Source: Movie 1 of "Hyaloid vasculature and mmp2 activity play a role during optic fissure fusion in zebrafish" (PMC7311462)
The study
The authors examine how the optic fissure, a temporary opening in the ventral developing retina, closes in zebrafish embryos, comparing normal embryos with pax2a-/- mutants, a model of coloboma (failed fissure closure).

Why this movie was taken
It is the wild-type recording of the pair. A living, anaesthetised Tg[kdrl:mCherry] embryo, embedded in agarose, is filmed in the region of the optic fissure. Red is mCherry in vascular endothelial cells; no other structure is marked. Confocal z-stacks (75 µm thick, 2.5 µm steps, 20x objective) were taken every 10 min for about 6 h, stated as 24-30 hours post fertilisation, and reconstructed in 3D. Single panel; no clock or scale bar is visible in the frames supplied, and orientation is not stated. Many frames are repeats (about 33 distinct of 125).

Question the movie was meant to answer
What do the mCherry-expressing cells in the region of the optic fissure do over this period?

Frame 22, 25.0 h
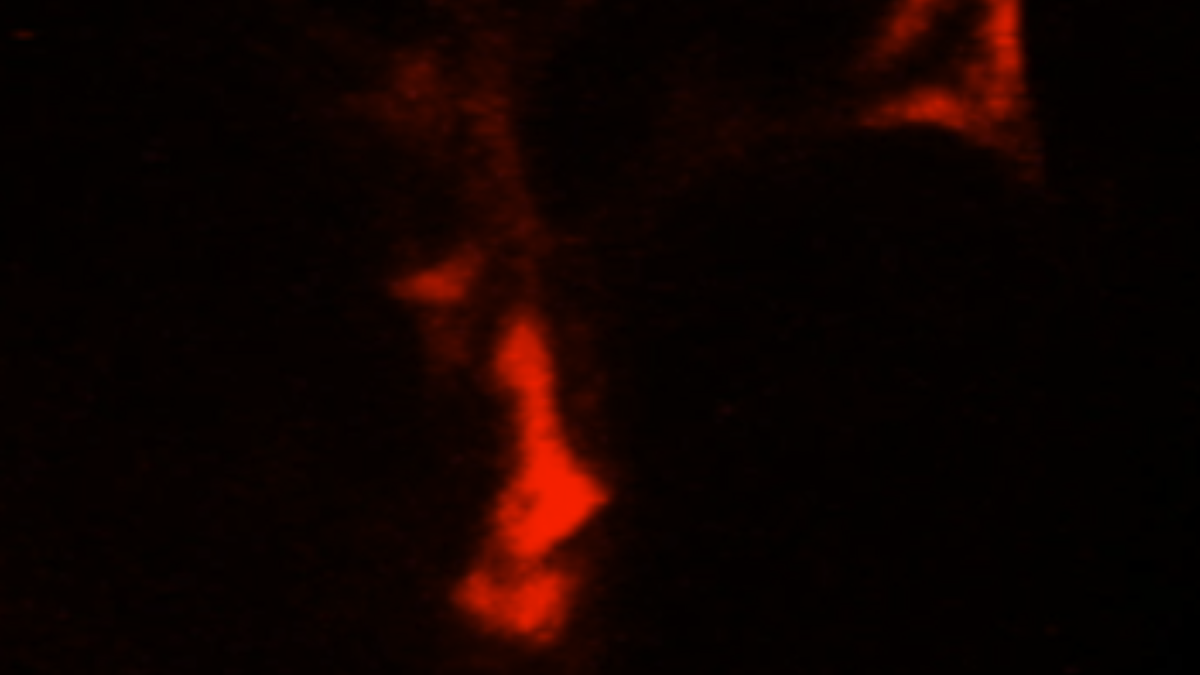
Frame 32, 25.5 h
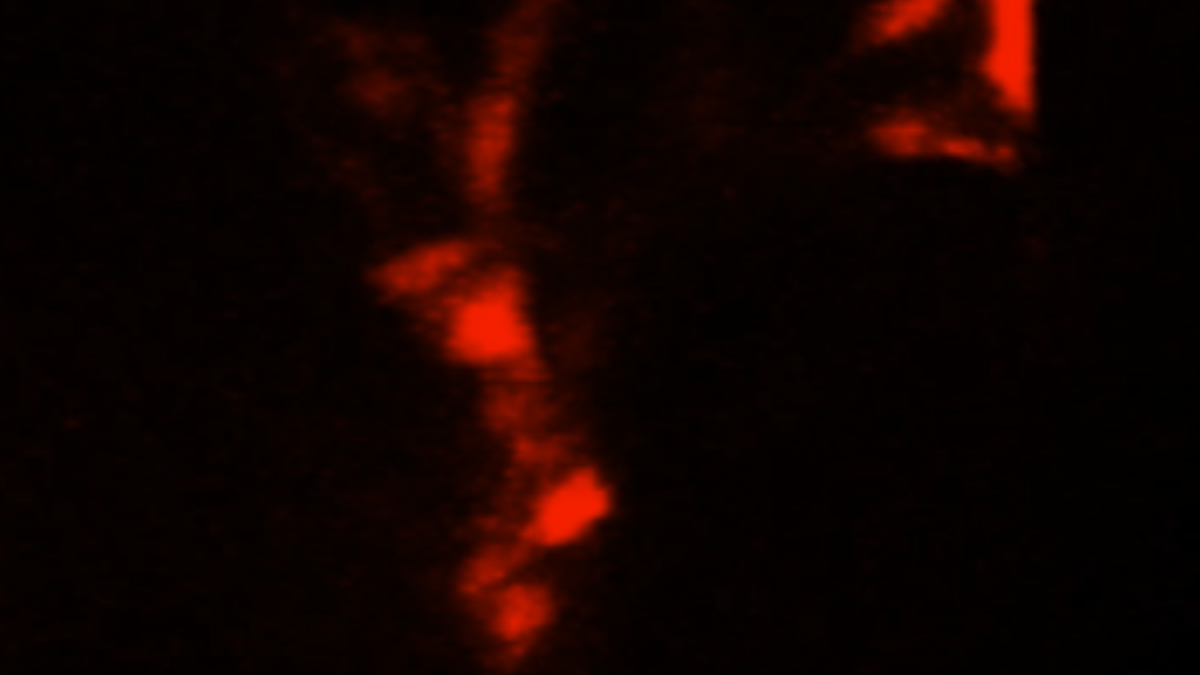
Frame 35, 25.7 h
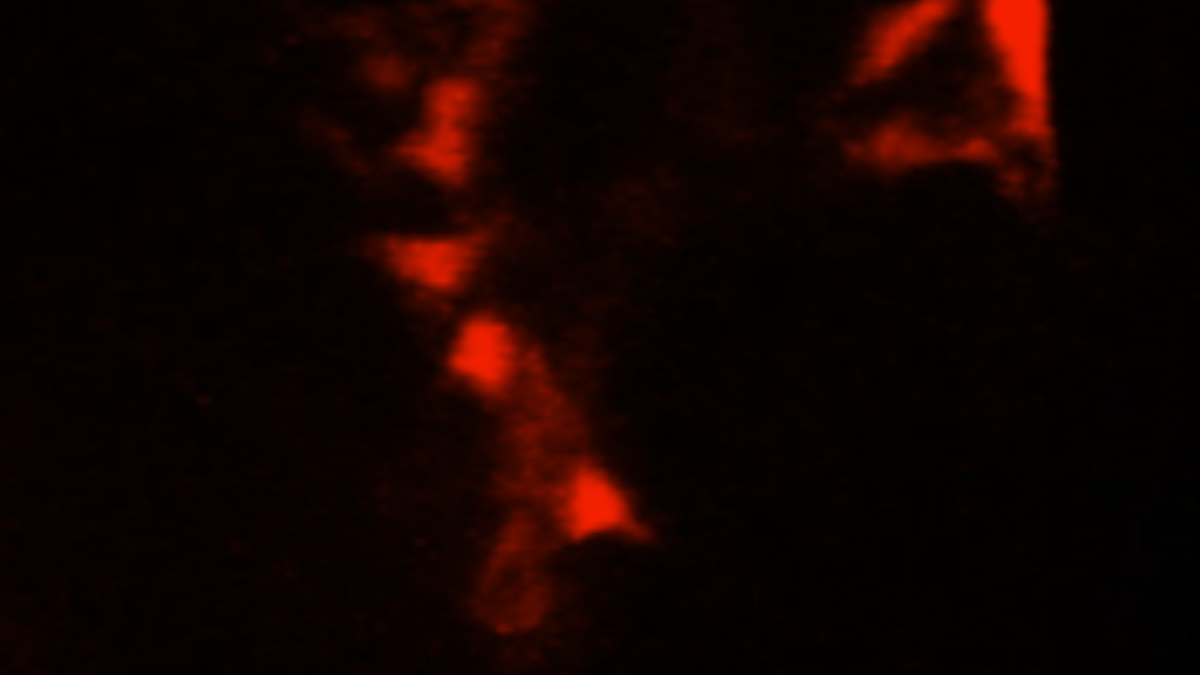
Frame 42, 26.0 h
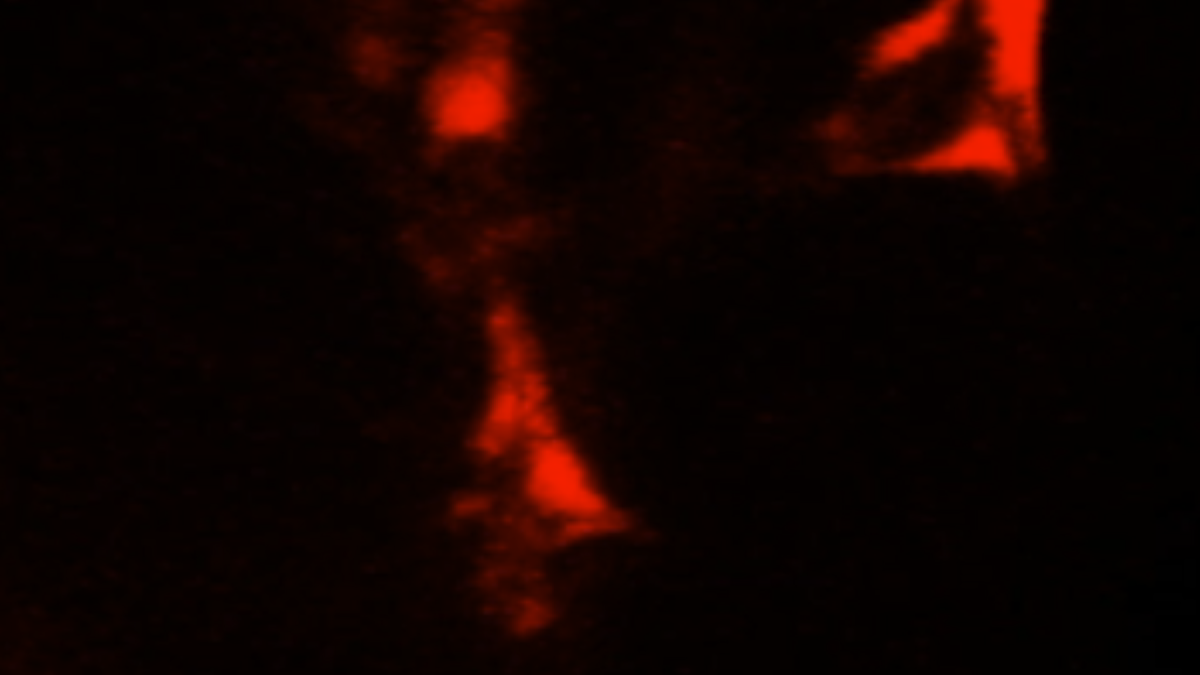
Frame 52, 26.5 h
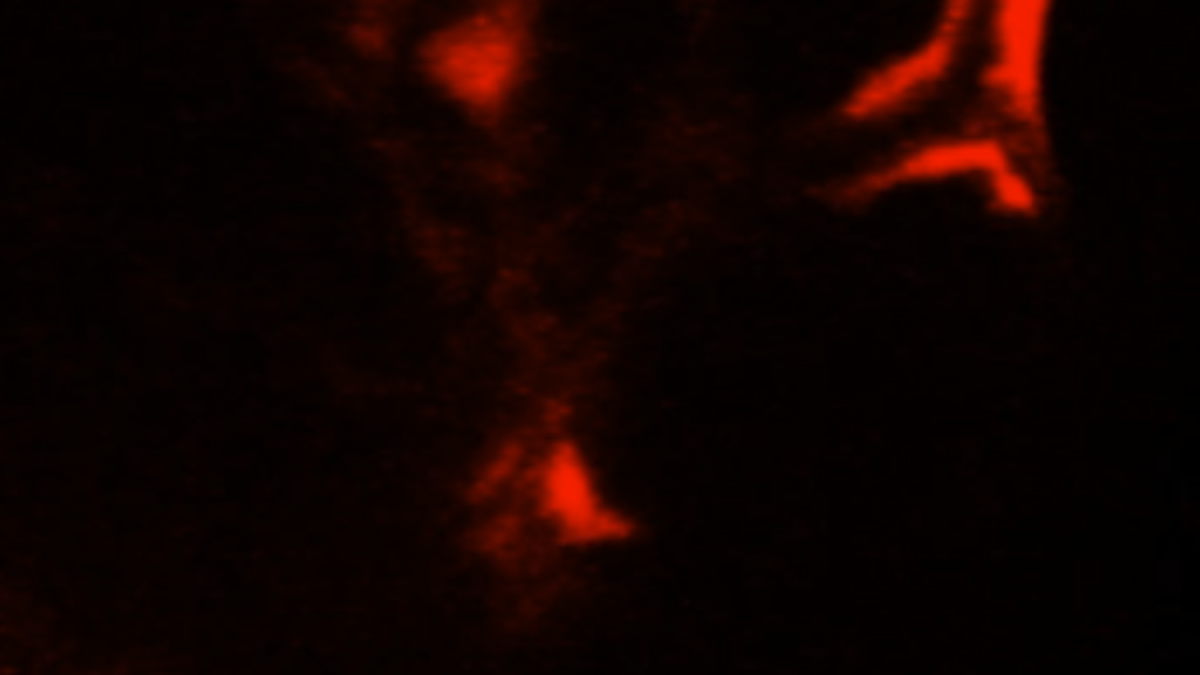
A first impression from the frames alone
The fissure loses its bright endothelial column while neighbouring vessels stay bright. Seen: a thick continuous cord becomes a file of bodies by 25.7 h. The middle is nearly empty by 26.5 h, the base is weak by 27.5 h, and only haze and a faint spot remain at 30.0 h. The lateral vessel and far body stay bright, which argues against general bleaching. Established: endothelial cells normally enter through the fissure and build hyaloid vessels. Inference: a normal-looking start followed by poor maintenance would fit a pax2a-/- defect if the file order means this is the mutant. It could equally be a pulse of cells passing inward, flattening, or signal lost with depth. The loss runs middle first and base last, which does not look like a simple column emptying from base to tip.

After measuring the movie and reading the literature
Blood vessel precursors thin out in mutant eye fissure
In this recording, which turns out to be the pax2a mutant zebrafish and not the normal one, the bright file of vessel-forming cells in the gap under the eye breaks up and its middle goes almost dark within about three and a half hours, in line with the shortage of cells the authors already report.

What cannot be tested comes first. There is one mutant time-lapse, without depth data, death marker or trackable cells. Why the signal falls is therefore inferred.

Which embryo is this? Four of four early panels in the pax2a-/- row of Figure 2A show this movie's structures by eye, and the normal row matches the other time-lapse, debris included. The supplement lists Movie 2 as pax2a-/-. The recording is the mutant; the brief's wild-type label is wrong.

The change is real in this embryo. A thick, saturated endothelial cord becomes four separate bodies by frame 35. The middle falls from 66 to 7 grey levels by frame 71, the base from 65 to 9 by the end. The base spot holds its place, so sideways drift is not the reason. Two details need correcting. The base passes half its early level before the middle does. And the fissure is not left with haze alone: at frames 91 and 101 a thin beaded line again links the lens-end body to the base.

The normal embryo is the control. A gap of at least 150 pixels appears in 5 of 22 mutant images and 0 of 23 normal ones at threshold 60, and 9 of 22 against 0 of 23 at higher thresholds. The middle keeps about 0.25 of its early signal, against 0.6.

Several measurements speak against a purely mutant loss. At threshold 40 no gap reaches that length in either movie. The base fades alike (0.14, 0.20 retained), as does the whole corridor (0.34, 0.38). Final occupancy is 0.59 against 0.65, the normal movie also has strongly faded windows, and band results depend on placement. Fixed mutants still hold roughly 15 cells and a visible column at 32 hpf. The near-black live fissure thus probably exaggerates the deficit; depth, bleaching or flattening may supply the shared part.

The best reading remains the authors' own: both genotypes start with cells in the fissure, and fewer pass in pax2a-/-, supported by their counts of about 22 against 15, and 24 against 15. Whether cells fail to arrive or fail to stay is untested.

The nearest paper is the source itself. Other opened papers describe normal hyaloid entry and displacement or a BMP perturbation; searches found no earlier pax2a time-lapse. What remains is one embryo's mid-column gap and brief strand. The finding is mainly a restatement of the paper's result, plus a correction of the movie's label.

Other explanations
1. Depth, focus or scattering loss as the eye grows: about 60% as a contributor, 20% as main cause. For: base fades in both genotypes and turns diffuse; fixed mutants keep cells. Against: top body and lateral vessel stay bright, though possibly at other depths; a thin line returns at frames 91-101. Untested: z data not supplied.

2. Normal pulse of cells passing inward and thinning: about 35% as a contributor. For: beads, a persistent lens-end body, thinning in the normal embryo. Against: no large gap in 0 of 23 normal images at thresholds 60-120. Untested: no cells tracked.

3. Photobleaching: about 10% as main cause. For: shared fading. Against: lateral region brightens, but it enters the field and saturates, so this is a weak control.

4. Endothelial death or retraction: about 10%. No death marker; no debris seen here.

5. Sideways drift: under 5% (base spot stable).

6. Display rescaling: under 10%. Median background is 3 in every image, but blacks are clipped.

(Contributors overlap, so the figures do not sum to 100%.)

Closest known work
Nearest: PMC7311462 (source, opened). Same embryo; reports fewer hyaloid cells in pax2a-/- fissures and counts them at 32 and 36 hpf. Left over: only the measured mid-column gap and brief thin strand in one embryo.
PMC5826230 (passages opened): hyaloid vessel displaced superficially during normal closure, 34-46 hpf; later stage, normal embryos.
PMC7215994 (passages opened): live hyaloid artery and vein; vessels and mesenchyme remain in the fissure after BMP induction; other perturbation, opposite direction.
PMC5405983 (passages opened): artery and vein enter through the fissure at 1 dpf, vein later transfers laterally; wild type.
PMC4406013 (passages opened): trail of endothelial cells toward the fissure at 20-23 hpf; resembles the file of cells, normal embryos.
James et al. 2016 (tln1) and Weiss et al. 2012 (lmo2): not opened, known only through citations in these papers.

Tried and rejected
Gradient-over-peak sharpness: too variable to prove or exclude defocus. Whole-corridor signal: does not separate genotypes (0.34, 0.38). Final row occupancy: barely separates them (0.59, 0.65). Sliding windows show that retained fraction depends on where the band lies: 0.13 to 1.68 in the mutant and 0.14 to 0.70 in the normal movie, so the fixed middle-band contrast is not anatomically secure; the gap test, which needs no matched band, was added for that reason and is positive at thresholds 60-120 but not at 40. Lateral vessel as bleaching control: downgraded. 48 hpf rotations: thinner-looking mutant stalk, cannot time the loss. Cell tracking not attempted.

